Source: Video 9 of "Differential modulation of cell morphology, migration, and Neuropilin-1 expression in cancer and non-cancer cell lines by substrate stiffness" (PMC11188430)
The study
The authors culture human tumoral and non-tumoral cell lines on polyacrylamide hydrogels of different stiffness (0.15, 3.43 and 80 kPa), coated with poly-L-lysine, and compare cell shape, protrusions, migration and expression of the receptor Neuropilin-1 (NRP1).

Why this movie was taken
It belongs to the NRP1 knockdown experiment in PC-3 cells, a human metastatic prostate cancer line, on 80 kPa gels. The file has no caption; from its number and the text it is most likely cells transfected with siRNA against NRP1 (20 or 30 pmol, dose not stated), but a control or mock-transfected culture cannot be excluded. Cells were transfected, reseeded on gels after 24 h and filmed about 48 h later. Single-panel phase contrast, with no fluorescent marker. The methods give one image every 20 s for 2 h 30 min, which fits the 450 frames. No clock or scale bar is visible in the supplied frames.

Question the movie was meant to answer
How do individual cells change shape, form protrusions and move on this gel under this treatment?

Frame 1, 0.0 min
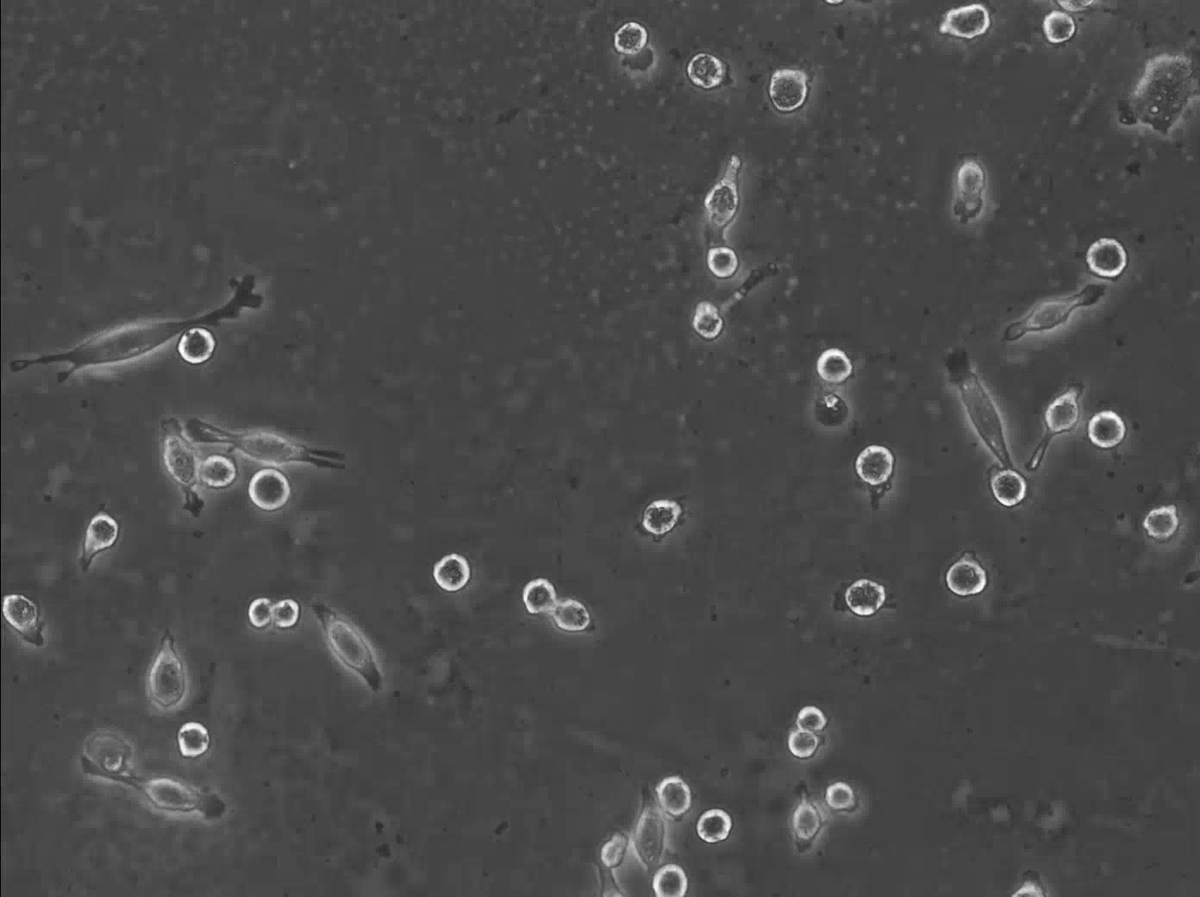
These are PC-3 prostate cancer cells, living singly or in small groups on a stiff (80 kPa) gel. To spread and crawl, such a cell pushes its membrane out by polymerising actin, grips the substrate, pulls with actomyosin and releases its rear; a stiff gel normally resists that pull and so favours spreading. Poly-L-lysine holds cells largely by charge, so integrin grip probably depends on matrix proteins from serum or the cells themselves. NRP1 is a co-receptor for VEGF and class 3 semaphorins that also influences integrin adhesion. The film asks how cells shape themselves and move when NRP1 is probably depleted, although the treatment is not certain and nothing here reports NRP1 level.

The population starts out mixed. More than half of the cells are round and strongly refractile, so they are thick and weakly spread; some could be mitotic or dying, and the touching round pairs may be recent daughters or simply neighbours. A minority have flattened into spindles with thin, phase-dark protrusions at opposite ends, some forked or ending in small ruffled-looking pads, which suggests adhesion and tension along one axis. Teardrop cells with a single process look intermediate, but one frame cannot show whether they are extending or retracting.

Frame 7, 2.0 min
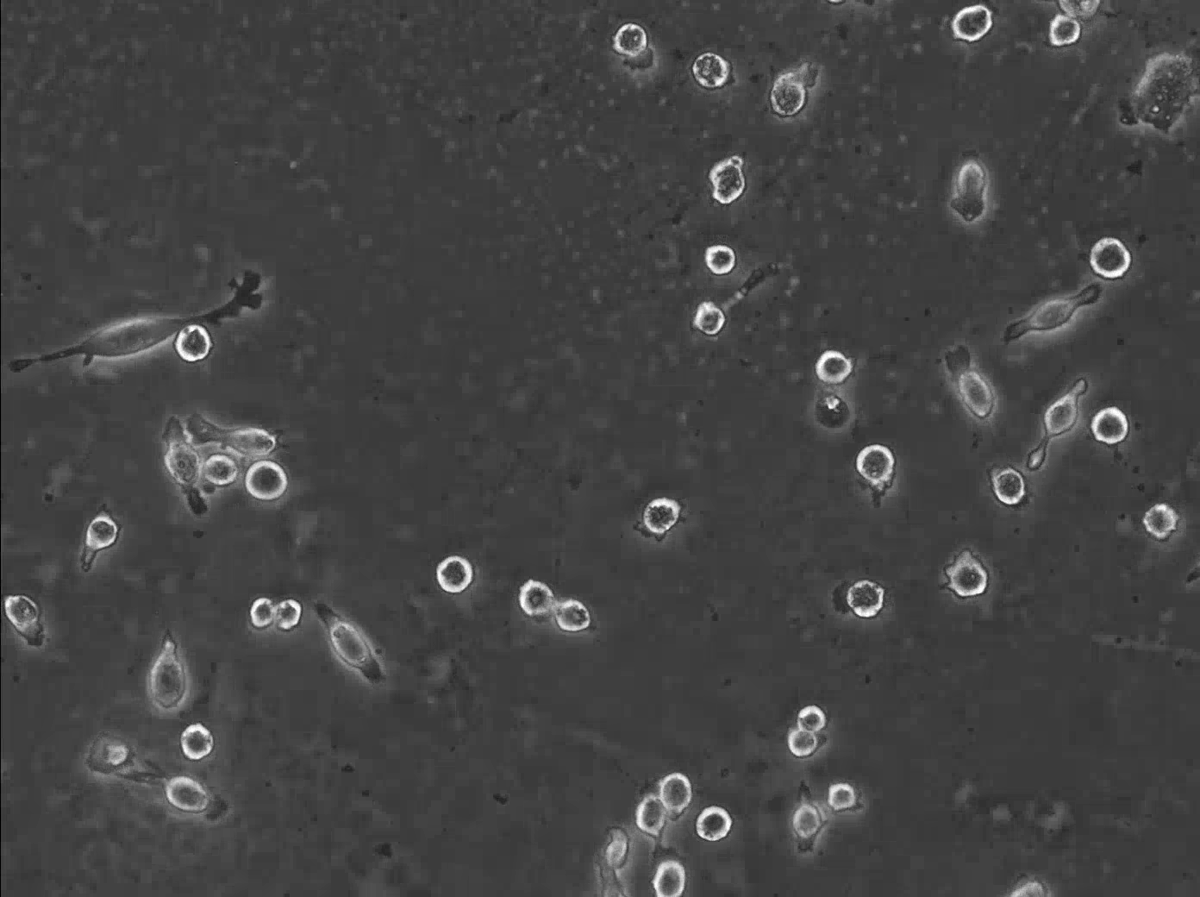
Several spindle cells are losing their grip at one end, and the stored tension pulls that end in within a minute or so. The spindle next to the round cell on the right side of the group still spans to that neighbour at 0.3 min. By 1.0 min its tail has recoiled into the body, while the broad pad at its other end stays in place. The forked cell in the left cluster withdraws its paired processes just as abruptly. Such speed fits adhesion failure followed by elastic and actomyosin recoil better than slow actin disassembly.

Whole-cell rounding happens too: the upper central bipolar cell draws in its lower process, then its upper one, and a spindle in the bottom group becomes compact. Meanwhile, a round cell near the top pushes out a new, probably actin-driven protrusion, so spreading and retraction coexist. The largest spindle keeps both main anchors. NRP1 loss could weaken adhesion, but weak grip on poly-L-lysine or disturbance at the start of filming could do the same.

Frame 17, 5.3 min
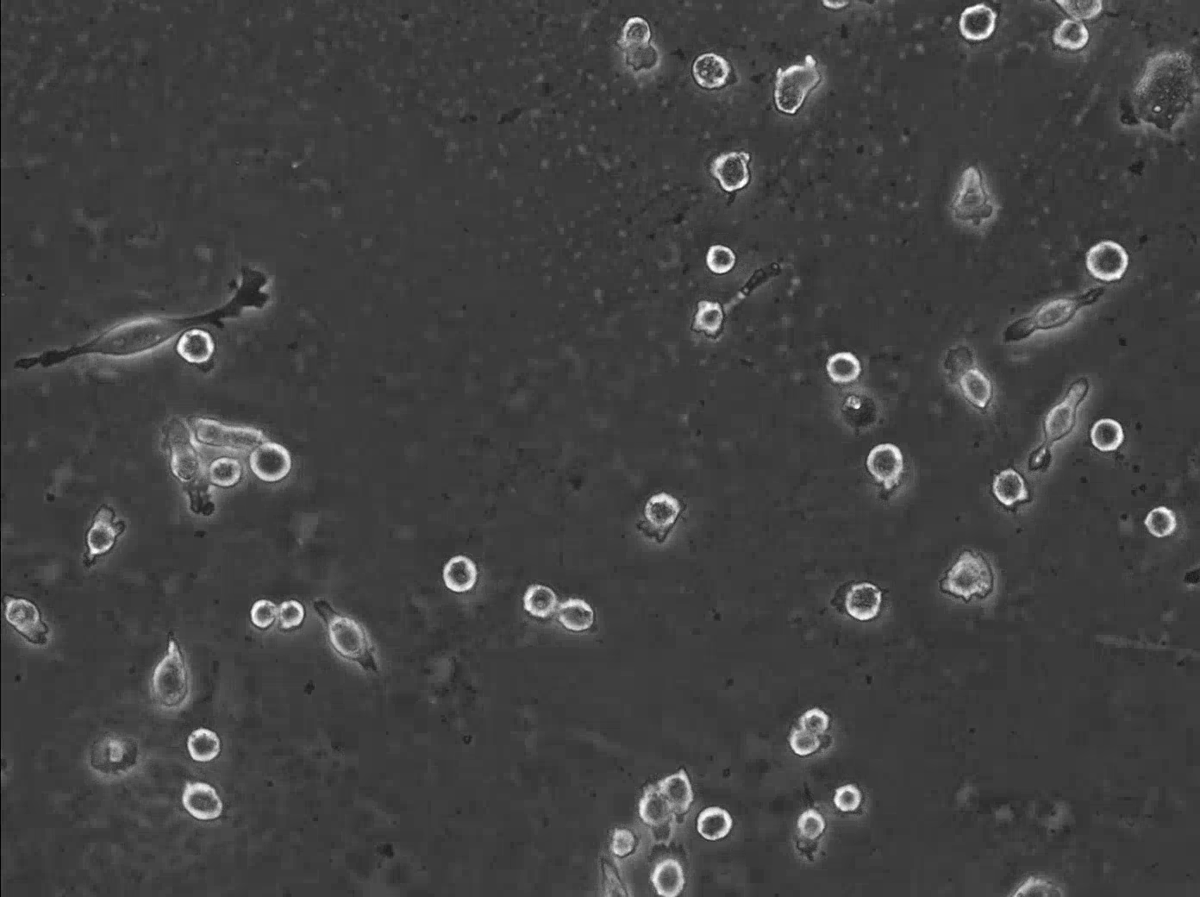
Retraction continues, but several cells are now gaining ground, so the population is remodelling in both directions rather than simply detaching. In the lower-left pair, the lower cell's process toward its flat neighbour thins by 2.7 min, leaves a small nub by 3.0 min and is then absorbed. The pad at its other end also withdraws, and the cell rounds up. The neighbour stays flat, so losing that link does not round both cells. A cell in the bottom group also rounds early.

Meanwhile, the spiky round cell in the lower right flattens and widens its margin, and the oblong cell in the upper right fans out into a triangle with a broad, ruffled base. The teardrop cell on the far left adds a process opposite its first. These gains take minutes, which fits Arp2/3-driven actin growth, whereas the lost links went faster. Protrusion evidently still works; keeping an anchor may be the weaker step, though without a control this cannot be assigned to NRP1. The largest spindle still holds both ends.

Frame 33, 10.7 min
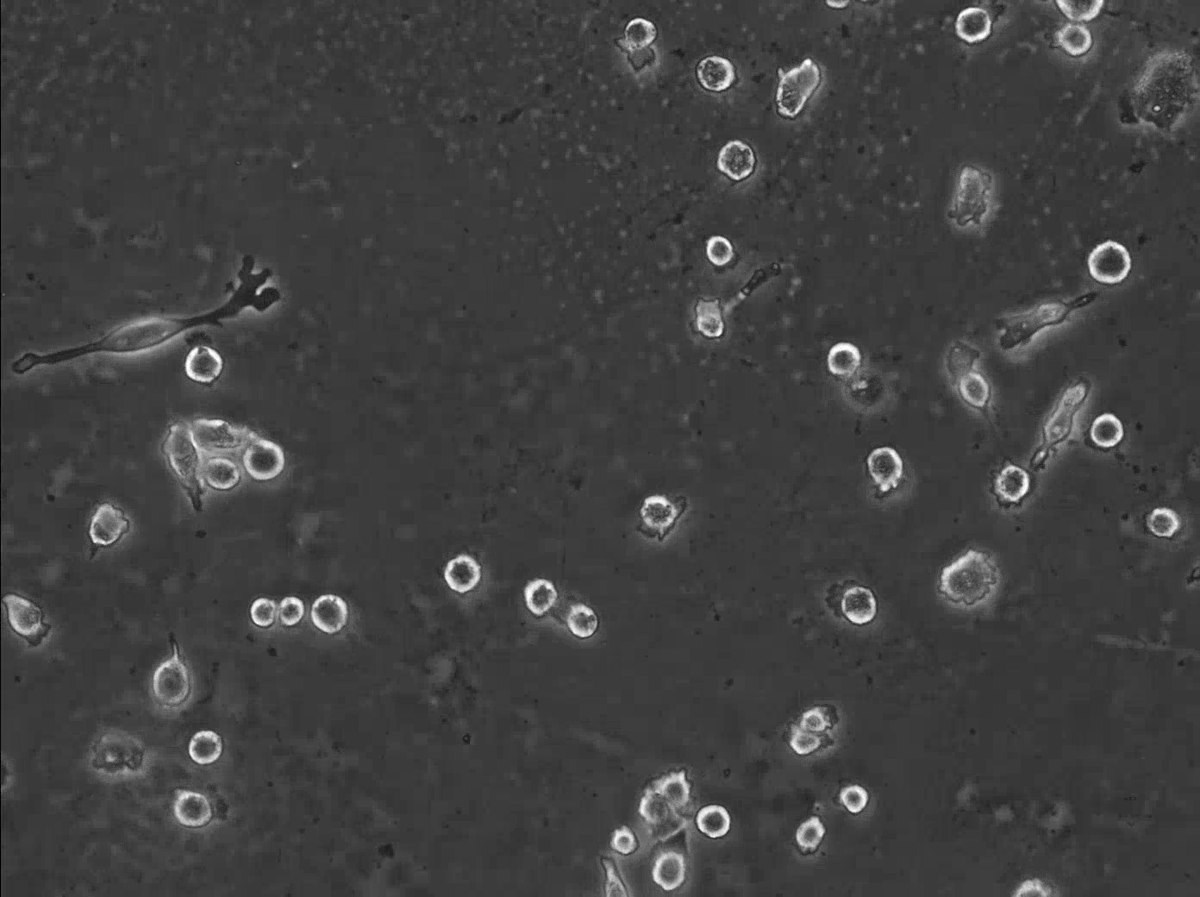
Adhesion is still the abrupt step: the spindle beside the small round pair loses its bipolar shape within a minute. It is stretched between two processes at 5.3 min and round by 6.3 min, with its body shifted toward the pair. The far end therefore probably released first, and contraction pulled the cell toward the anchor that still held. It stays round through 10.7 min, so it does not quickly respread.

Elsewhere, cells gain area more slowly. The lower-right cell spreads into a broad disc with a scalloped edge, and the two right-hand spindles widen, as expected for lamellipodial actin growth. The largest spindle divides its forked end into distinct lobes, while its opposite tip tidies into a small pad, so it is reshaping its anchors without losing them.

The touching central pair moves apart from about 8 min, leaving a faint process between the cells; this could be late daughter separation or simple loss of contact. In the left cluster, the forked tail narrows to a point.

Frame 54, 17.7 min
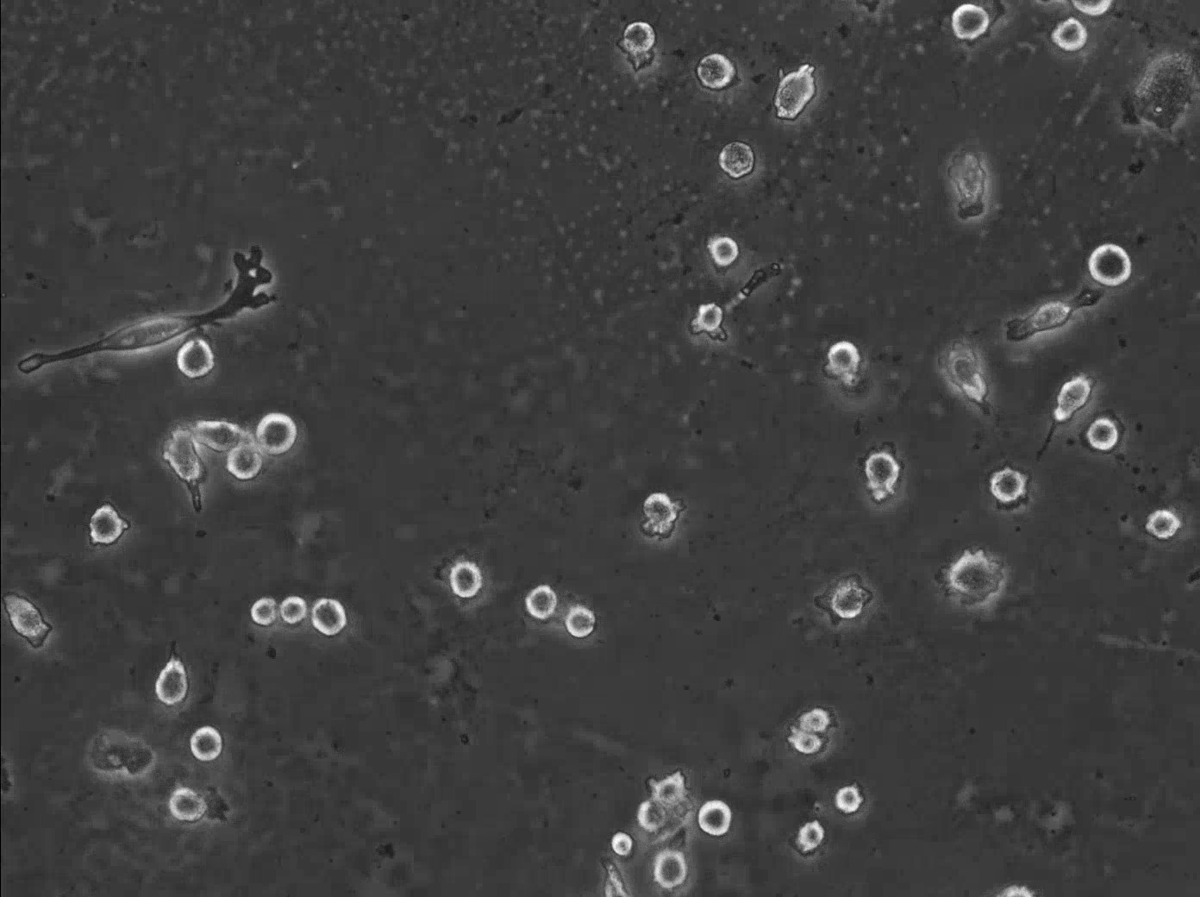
Another spindle fails at one end after several minutes of holding tension. The lower of the two right-hand spindles stays stretched through 15.4 min; by 16.7 min its body is compact at the upper anchor, joined to its old position by a thin tail. The lower pad has probably lost most of its grip while a retraction fibre stays attached, so this release is only partial.

The left cluster also loosens: its inner cell rounds up and parts from the flat left-hand cell between about 14 and 17.7 min, but keeps touching the large round cell. Weakening substrate or cell–cell adhesion could each explain this.

Spreading continues. The teardrop cell above widens its front into a fan opposite a narrow tail, a polarised shape consistent with actin-driven protrusion. Near the lower-right disc, a round cell shifts its body onto its pad, a short forward step. The disc itself is now spikier, with a brighter centre, suggesting contraction. The largest spindle still holds both anchors.

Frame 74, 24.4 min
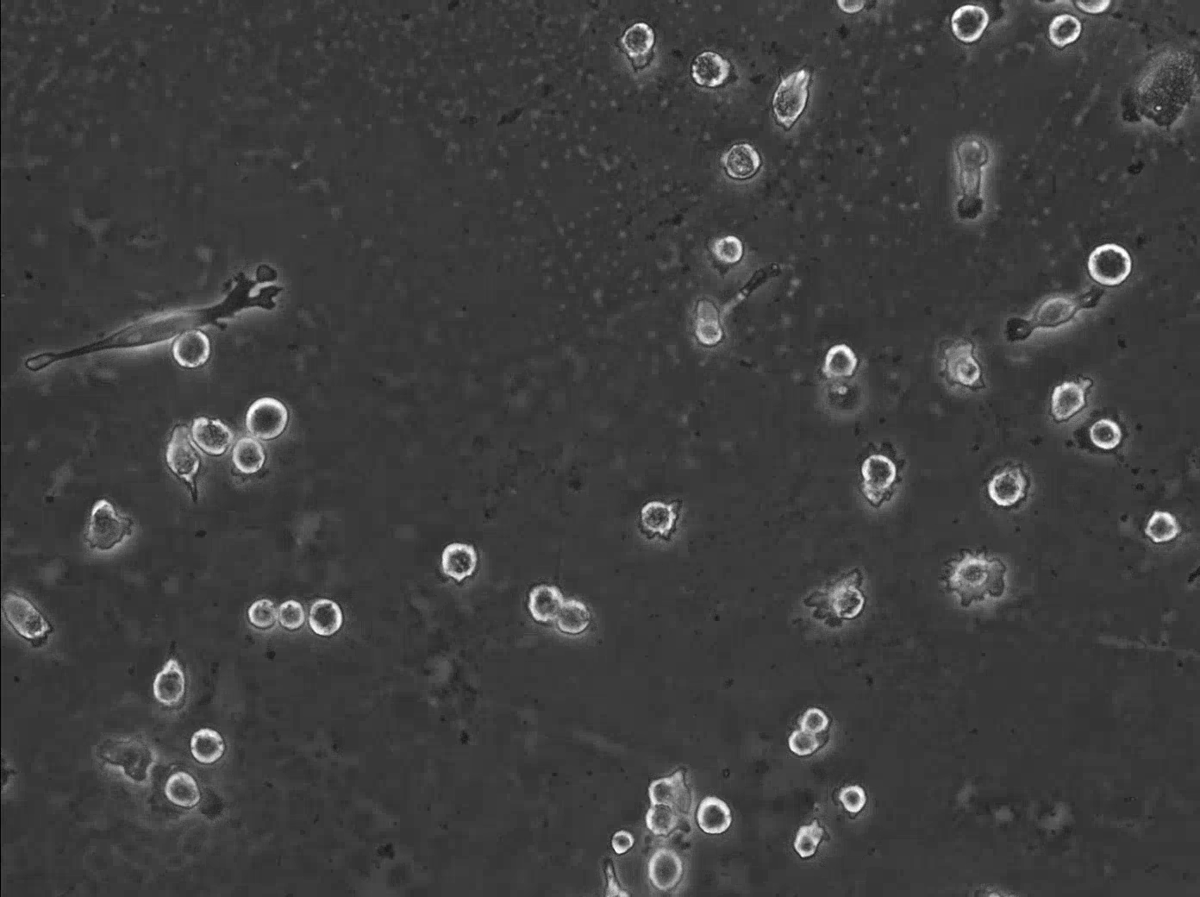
Polarity proves short-lived here: the fan-shaped cell below the upper-right spindle loses its narrow tail over about 21 to 23.4 min and draws its fan into a compact, spiky body. Its front and rear therefore fail together, without a lasting step forward. The neighbouring cell that hung on a thin fibre has freed it and broadens at its upper anchor, completing the earlier partial release. In the left cluster, the upper bridging cell shortens and rounds over several minutes, with a ruffled edge, which fits active contraction with gradual loss of adhesion more than a snap.

Other cells gain ground: the spiky cell left of that cluster opens a one-sided fan, and beside the lower-right disc a cell extends a lobed lamella, both consistent with branched actin growth. The disc also re-extends its margin. Two central round cells regain contact by about 20 min, so small gaps can be reversible and need not mark division. The largest spindle rearranges its forked anchor but stays attached at both ends.

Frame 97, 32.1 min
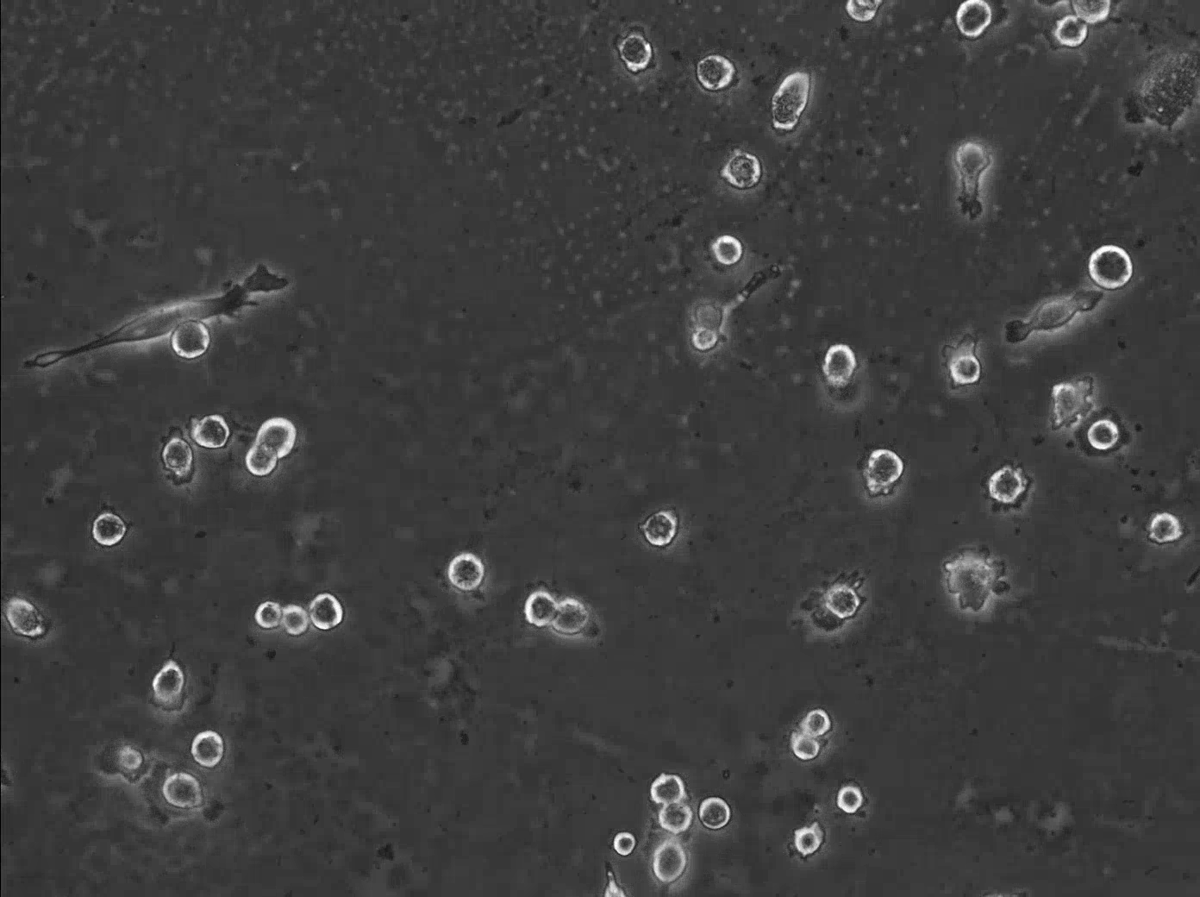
Rounding dominates this interval, and it is mostly gradual. The cell left of the left cluster draws in its recently opened fan over about 6 min and is a small sphere by 32.1 min, so that protrusion did not mature into lasting grip. The flat cell of the lower-left pair, which outlasted its neighbour's collapse, also gathers into a small round body with a faint skirt. Progressive shrinkage suggests cortical contraction while adhesions let go piecemeal, unlike the earlier snaps.

The left cluster rearranges: the tailed cell loses its tail and separates from its spiky neighbour, while the large round cell elongates and presses against the smaller one. Strengthening cell–cell contact is a likely cause; early division cannot be excluded, but no furrow is clear.

On the right, a compact cell spreads a broad, angular lamella, so actin-driven spreading persists. The largest spindle merges its forked anchor into one ruffled tip and stays bipolar.

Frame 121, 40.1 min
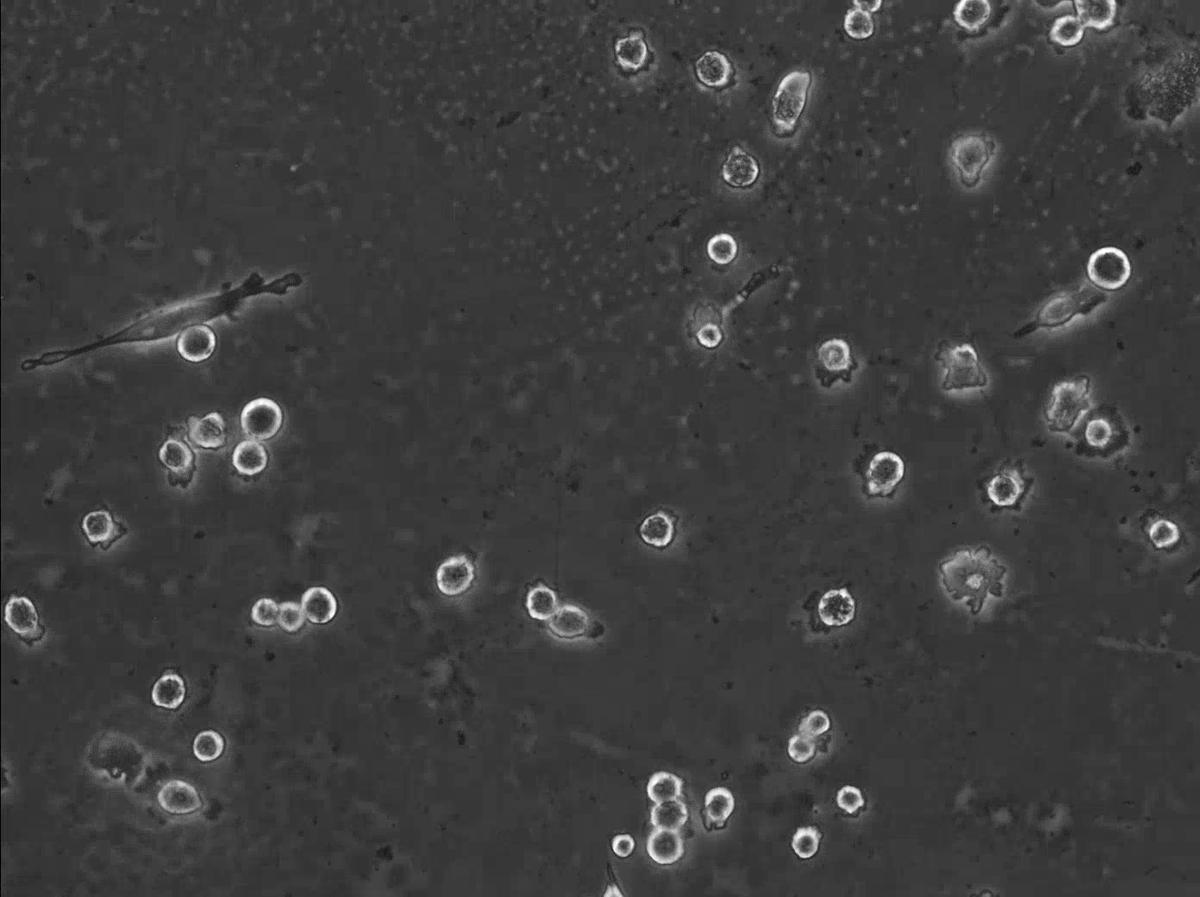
Rounding turns out to be reversible. In the lower-left pair, the flat cell that had gathered into a small body with a skirt loses that refractile body within a few minutes and becomes a thin, phase-dark patch. Rapid respreading is the likeliest reading, but with so little bright body left, lysis cannot be excluded. The small sphere left of the left cluster also pushes out a new short protrusion by 40.1 min.

In that cluster, the elongated cell rounds into a large sphere by about 36 min, touching its smaller neighbour over a smaller area. That weakens the earlier suggestion of strengthening contact and suggests that cortical tension outweighed adhesion.

The upper-right tailed cell pulls its tail in within about a minute, again fitting adhesion release. Below it, a compact cell opens a fan, while a nearby round cell gains a thin skirt, as actin-driven spreading would produce. The central round cell's small pads come and go without lasting anchorage. The largest spindle lengthens its right tip and keeps both anchors.

